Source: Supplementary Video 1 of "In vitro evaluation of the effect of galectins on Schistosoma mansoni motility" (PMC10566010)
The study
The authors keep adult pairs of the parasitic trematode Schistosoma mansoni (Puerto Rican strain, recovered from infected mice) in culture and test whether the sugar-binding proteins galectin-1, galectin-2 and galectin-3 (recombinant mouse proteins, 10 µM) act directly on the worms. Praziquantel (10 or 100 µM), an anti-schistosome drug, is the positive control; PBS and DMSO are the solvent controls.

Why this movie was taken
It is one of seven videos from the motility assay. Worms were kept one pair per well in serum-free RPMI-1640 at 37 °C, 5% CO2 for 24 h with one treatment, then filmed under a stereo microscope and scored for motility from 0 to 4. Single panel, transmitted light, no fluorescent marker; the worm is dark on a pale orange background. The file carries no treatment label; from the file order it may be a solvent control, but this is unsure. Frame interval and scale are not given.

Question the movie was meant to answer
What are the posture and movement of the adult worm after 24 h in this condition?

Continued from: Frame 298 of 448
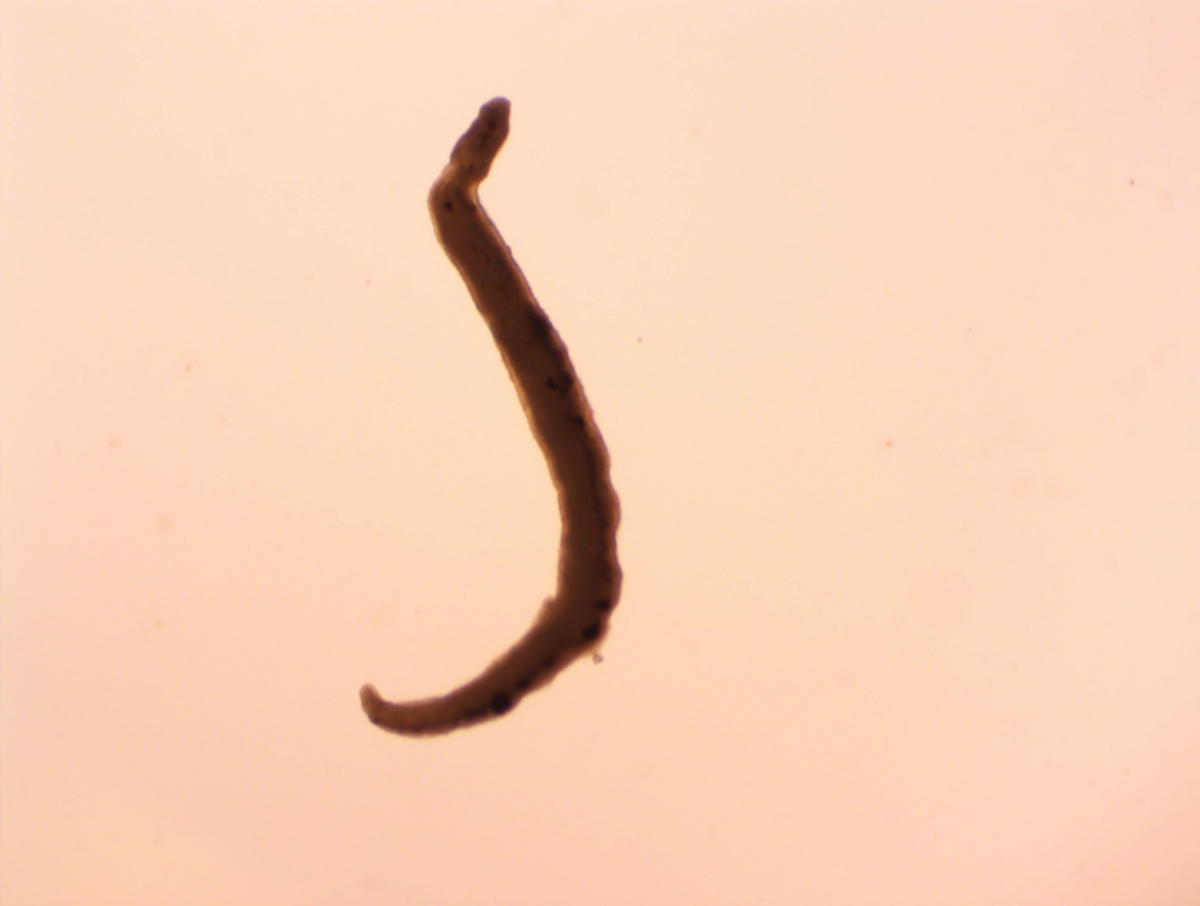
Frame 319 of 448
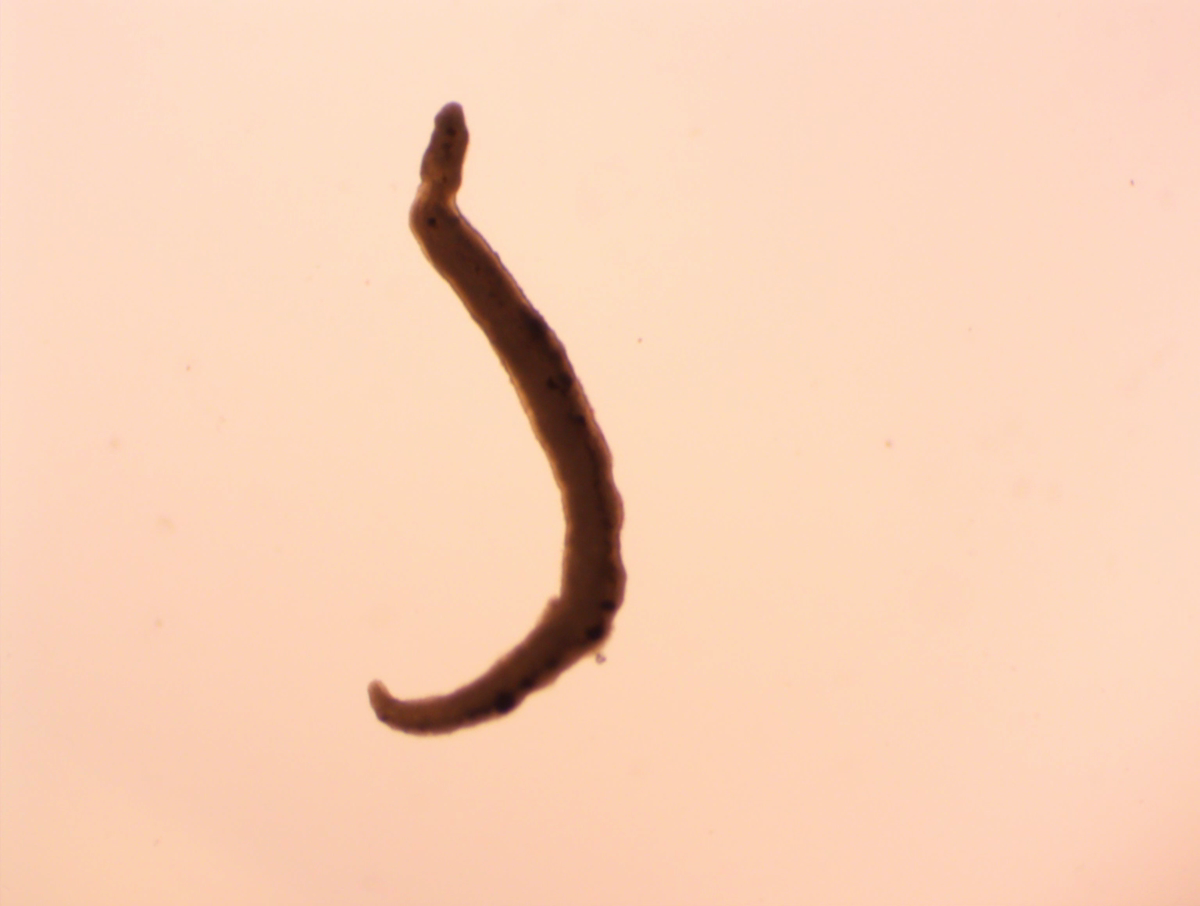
The worm finishes its opening stroke and begins to close again, this time led by the forebody. The front end is nearly still at first while the tail lowers slightly further. The forebody then starts swinging inward, and the anterior trunk follows with gathering speed as the tail lifts only a little.

The forebody turns inward by about 16 degrees but the anterior trunk by only about 7, so the bend at the neck straightens by roughly 10 degrees. A passively carried forebody should lag, and it appears to start turning slightly before the trunk. This strengthens the case for local muscle control at the neck: probably the longitudinal muscles on the inward-turning side shorten, or tension opposite is released. In the earlier two-ended closing the forebody was simply carried, so neck and trunk can be combined in different ways.

The anterior pigment patches again mark the pivot, and the rear bend barely changes. Steady pigment spacing and another reversal fit continuing motor drive without spasm; there is still no crawling.

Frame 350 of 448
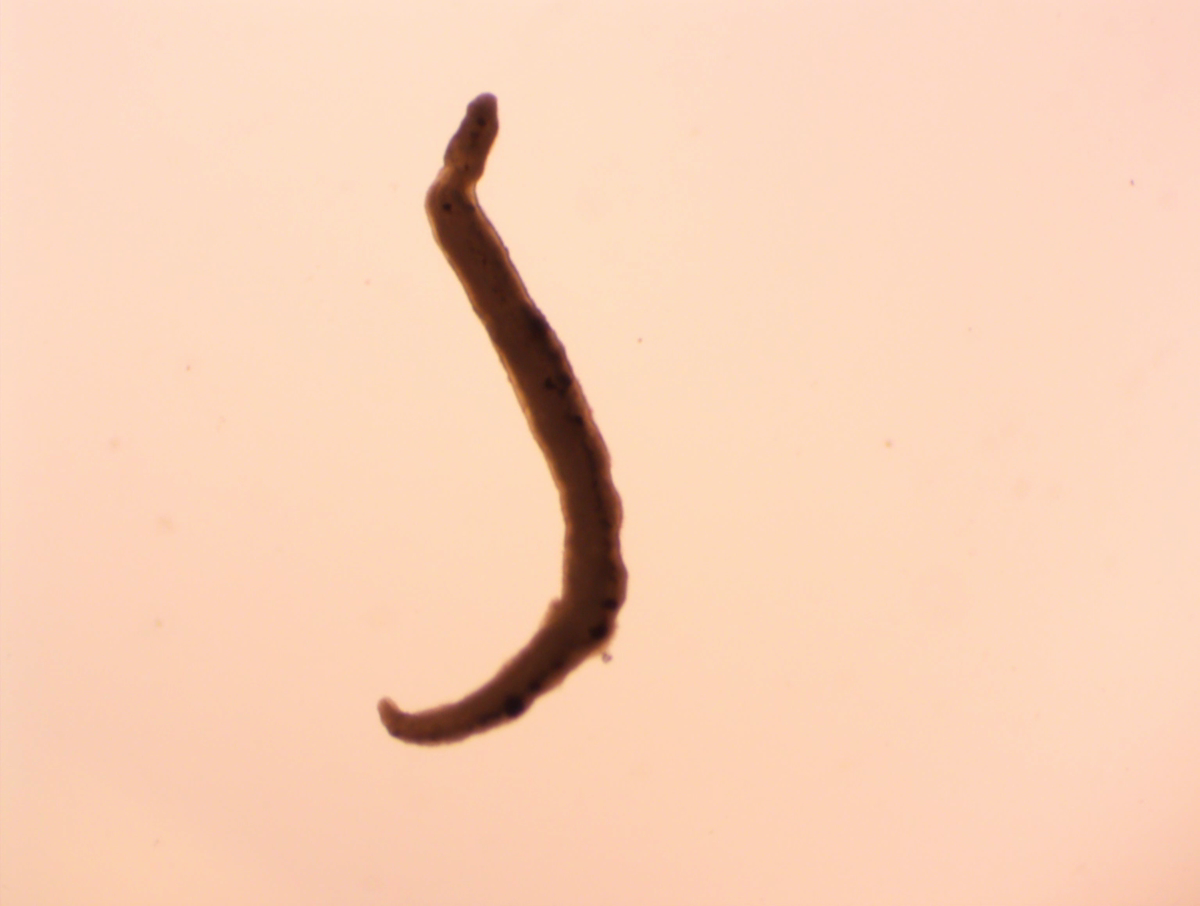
The worm cuts its latest closing stroke short and opens its C again. The head end drifts slightly further inward and the tail lifts a little, the body almost stops, and then both ends swing outward for the rest of the interval, the neck region slowing near the end. Both ends turn around at about the same time, which again fits a shared switch in motor drive rather than a wave.

The anterior trunk turns outward by about 7 degrees around the pigment patches and the tail by about 5, while the rear bend and tail hook persist. The forebody turns by perhaps 9 degrees, so the neck angle changes little. The neck's straightening during the last closing is therefore mostly not undone, suggesting that its muscles hold their new tone while the trunk reverses; passive stiffness could do the same.

Inner trunk muscles are probably relaxing, with outer muscles or recoil straightening the body. Steady pigment spacing and repeated reversals still argue against spasm, but the worm does not crawl.

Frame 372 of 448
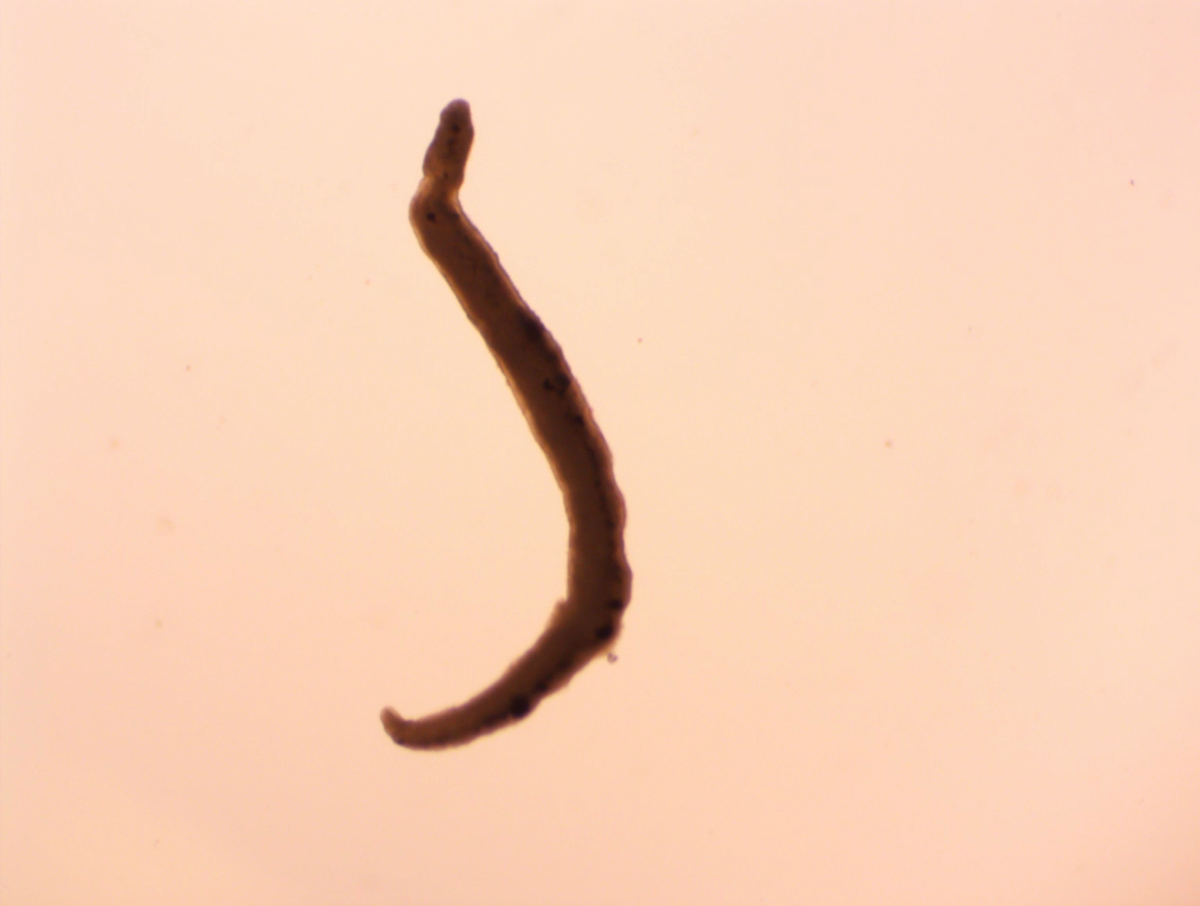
The worm's front stops opening first while the tail carries on, and then both ends close together. The head end swings only slightly further outward and holds almost still for about ten frames. Over the same time the tail keeps swinging away from the head, by about 9 degrees in all, straightening the hind trunk. The front and the tail then reverse within a frame or two of each other: the neck region moves inward with gathering speed as the tail lifts by about 5 degrees.

The anterior trunk turns inward by about 5 degrees around the pigment patches and the forebody by 6 or 7, starting with the trunk rather than before it, so here the forebody is mostly carried. Inner longitudinal muscles in both halves are probably shortening as the outer ones yield.

The tail's longer opening suggests that the hind body releases its tone for longer than the front, as it did at the end of the previous large opening, while the shared start of closing again fits common drive. Slower hind muscles could also prolong the opening; no travelling wave is evident. Steady pigment spacing shows no general contraction, so non-spastic bending continues without crawling.

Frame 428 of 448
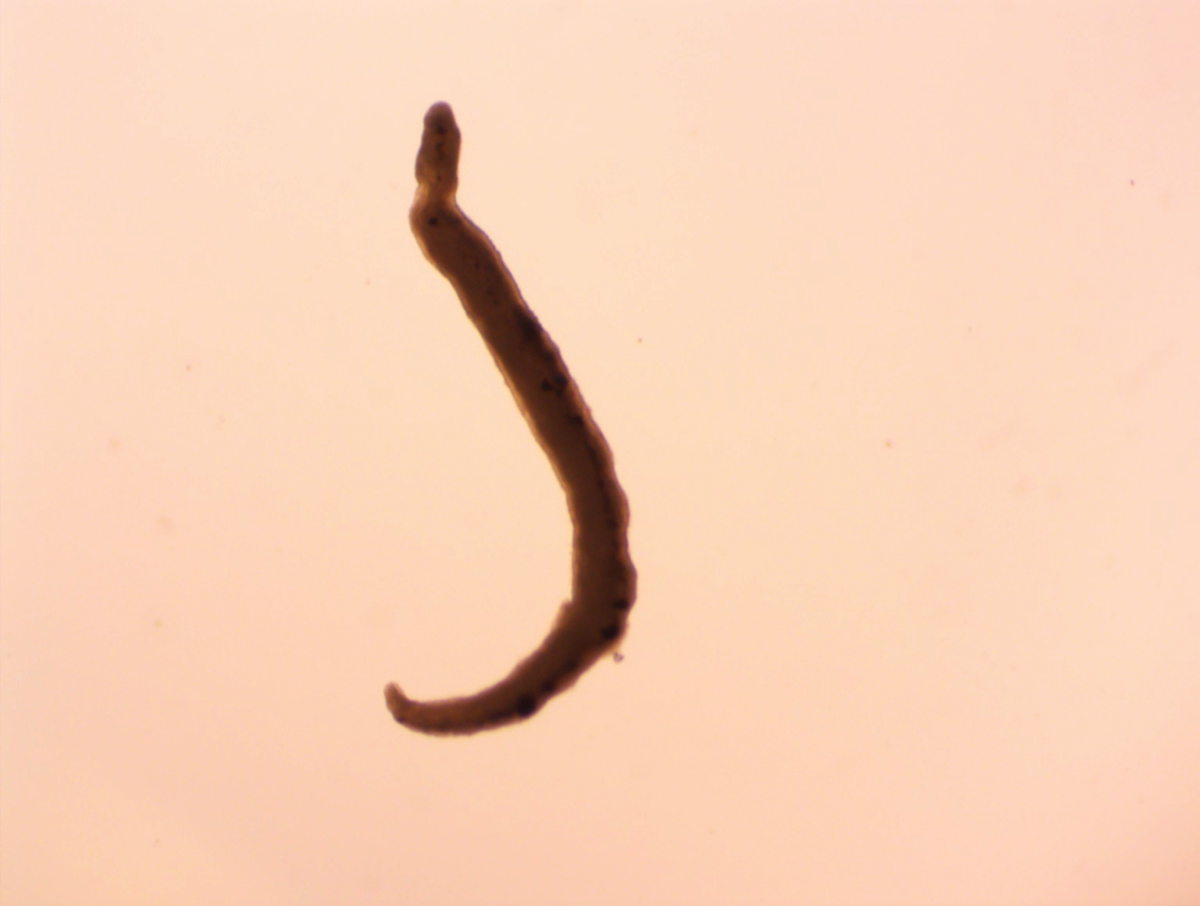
The worm's two ends fall out of step. The front leans inward in small steps, mostly by turning the forebody, while the tail lifts, lowers and then lifts again on its own timing. In that second lift the tail curls inward by about 7 to 8 degrees while the anterior trunk barely moves. The front next makes a brief outward swing of about 4 degrees in the trunk and 6 in the forebody while the tail holds its new position, and is already turning inward again at the end. Inner longitudinal muscles of the hind trunk and tail are probably shortening for the tail's lift without matching activity in the anterior trunk. This weakens the idea of one shared switch: drive to front and rear can be coupled, as in the larger strokes, or partly separate. No bend is seen travelling between them.

The forebody ends about 10 degrees further inward although the anterior trunk has almost returned, so the neck has straightened. That again points to local control of muscle tone there, although passive stiffness might hold the new angle.

The rear bend shifts slightly outward as the tail curls, and the tail ends about 10 degrees further inward. Pigment spacing remains nearly constant, so regional bending continues without general contraction or crawling.

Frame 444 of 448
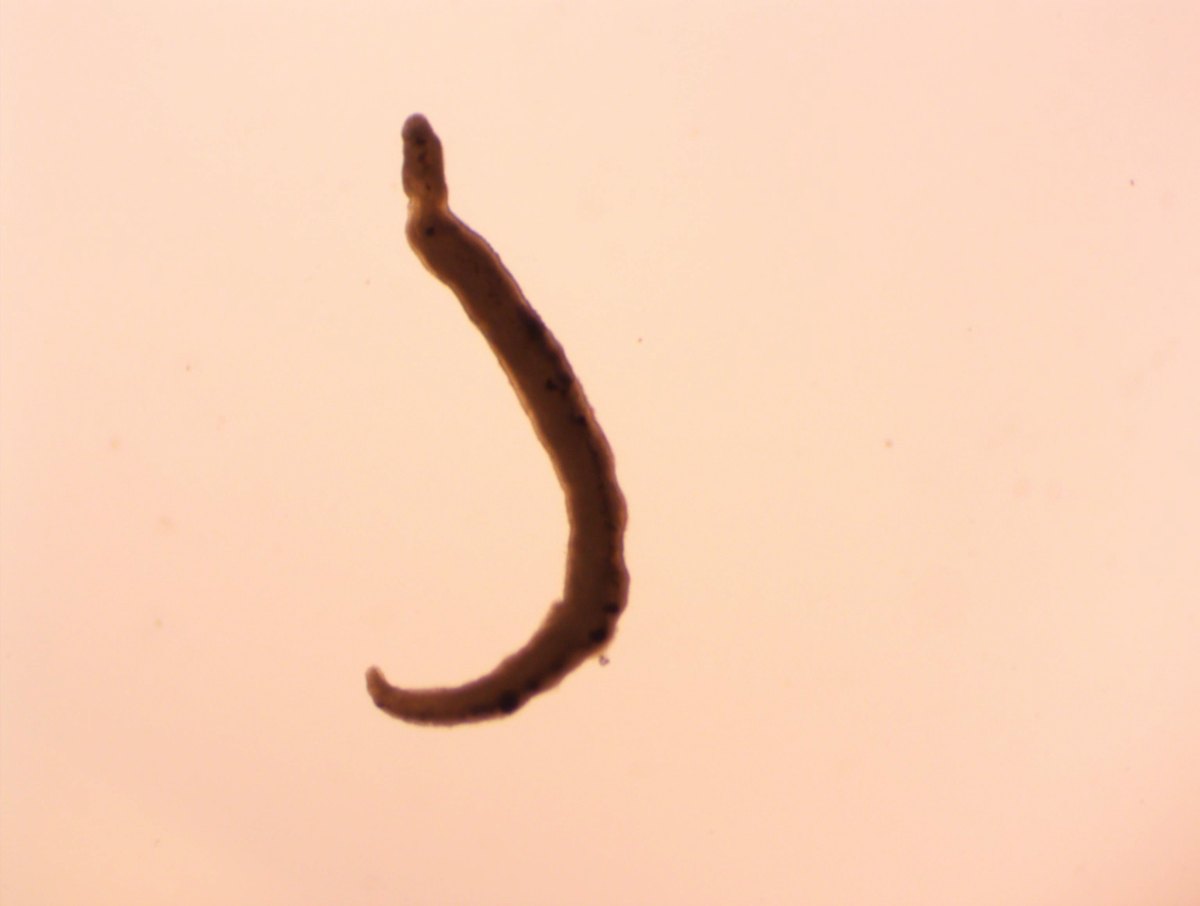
The worm's two ends are back in step. The front, already turning inward as the interval begins, keeps swinging inward while the tail goes on lifting toward the head, so the C closes steadily without a pause. Front and rear are coupled again after their spell of separate movement.

The new curvature is mostly in the mid-trunk. The anterior trunk leans inward by about 5 degrees, while everything behind the pigment patches turns the opposite way by a similar amount. The rear bend and tail hook hardly change, so the hind body is probably swung as a unit, unlike the last lift, when the tail itself curled. Inner longitudinal muscles around the pivot are probably shortening as the outer ones yield.

The forebody turns inward by about 11 degrees, twice as far as the trunk carrying it, and straightens the neck further. That favours continuing local muscle activity there over passive stiffness. Pigment spacing is steady. The worm is still bending in place, without spasm or crawling; its treatment remains unknown.

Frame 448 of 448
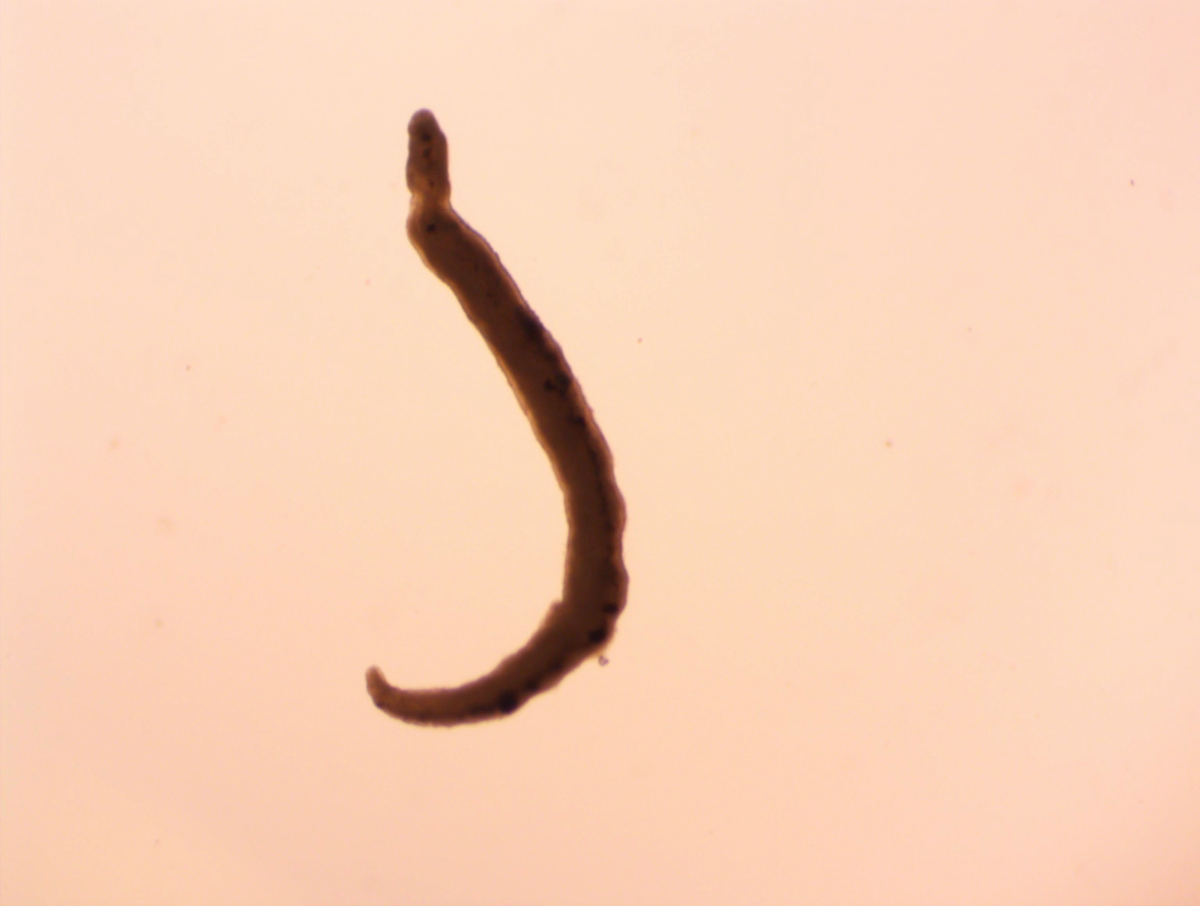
The worm stops closing and its front end begins to open again, led by the forebody. The head tip creeps outward and then gathers speed in the last frame. The trunk just behind the neck shifts only slightly in the same direction, and the tail stays where the closing left it. The forebody turns outward by only about 2 degrees, but steadily in one direction. Because it turns more than the trunk beneath it, the neck has begun to bend again, probably by shortening on its outer side or release on its inner side. The still tail again suggests that front and rear need not reverse together.

The movie ends mid-movement. It shows a worm in a C-shaped posture that, after 24 h, still bends, pauses and reverses, with regional control and no sustained spasm. It never crawls or visibly grips with a sucker. Retained motility cannot identify the treatment, and without a time scale the score stays open.

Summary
The worm, probably a male, bends by shifting tension between muscles on opposite sides of its soft body; without a skeleton, these act against its own tissue. Its C-shaped body opens until about frame 33, closes until about frame 66, and reopens until about frame 110. It then makes small, mostly front-end movements until about frame 236, with small separate swings of the tail. A larger closing stroke recruits both ends (about frames 236–266), followed by a long opening that ends at the front near frame 302 and at the tail near frame 308. It closes until about frame 327 and opens until about frames 354 (front) and 364 (tail). Between frames 372 and 428 the two ends fall out of step. They close together by frame 444, and the forebody begins opening again at the end.

The mid-trunk serves as the pivot, while the neck usually turns more than the trunk carrying it: over the movie the forebody swings through about 48 degrees, the tail about 44 and the anterior trunk about 26. Pigment spacing and body length change by only a few percent, so the worm bends without general shortening. The repeated reversals suggest alternating motor drive, probably neuronal, although elastic recoil may contribute. Times are frame numbers because the frame interval is unknown.

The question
The movie answers this partly. Posture is clear: the trunk stays extended in an open C with a hooked tail tip, neither tightly coiled nor markedly shortened (frames 1, 89, 260, 319 and 448), and the neck always bends the other way. Movement is also clear in kind: both ends bend in and out, pause and reverse, most obviously when the C is most closed near frame 266 and most open near frames 302 and 360. The worm does not crawl or visibly grip with a sucker.

This argues against complete spastic paralysis. One companion video of the study (Supplementary Material 3) shows a tightly coiled worm that does not move at all, as expected of a worm in drug-induced contraction. The worm here changes about 9% of its outline every 15 frames, within the 7–12% of four other moving worms (Supplementary Materials 2, 4, 6 and 7). These videos are unlabelled, so they show that it is not unusually still but not which treatment it had. A 0–4 score needs the time scale and scoring criteria, and one unlabelled worm cannot reveal a galectin effect.

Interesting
First, the forebody turns about one and a half to two times as far as the anterior trunk in most strokes, yet is almost simply carried in the large closing before frame 260. Near frame 190 it even swings outward while the trunk leans in. The neck may have partly separate motor control, perhaps for exploration. I am moderately confident; passive stiffness could contribute. Calcium imaging of neck and trunk muscle, or recordings of isolated forebodies, would test this.

Second, the ends are coupled but not rigidly. When closing gives way to opening, front and tail turn around within one to three frames (near frames 66, 266 and 327). When opening ends, the front stops 6 to 10 frames before the tail (near frames 33, 302 and 356), and between frames 372 and 428 the ends separate altogether. This could reflect adjustable coupling between front and rear motor circuits, or slower release of the hind muscles. I am confident of the timing but less sure of its cause, with three reversals of each kind. Tracking curvature in many worms, then cutting the nerve cords, would test it.

Third, the trunk never bends past straight into an opposite curve, and its rear bend and tail hook persist. In two companion videos (Supplementary Materials 2 and 7) a small projection near the neck, probably the ventral sucker, lies on the concave side of the curve, so the C may be a ventral curl and each closing a ventral flexion. Biased resting tone, the male's canal-forming body shape or contact with the dish could each favour it. My confidence in any one cause is low. Turning the worm over, filming from the side and comparing muscle-relaxed worms would help.

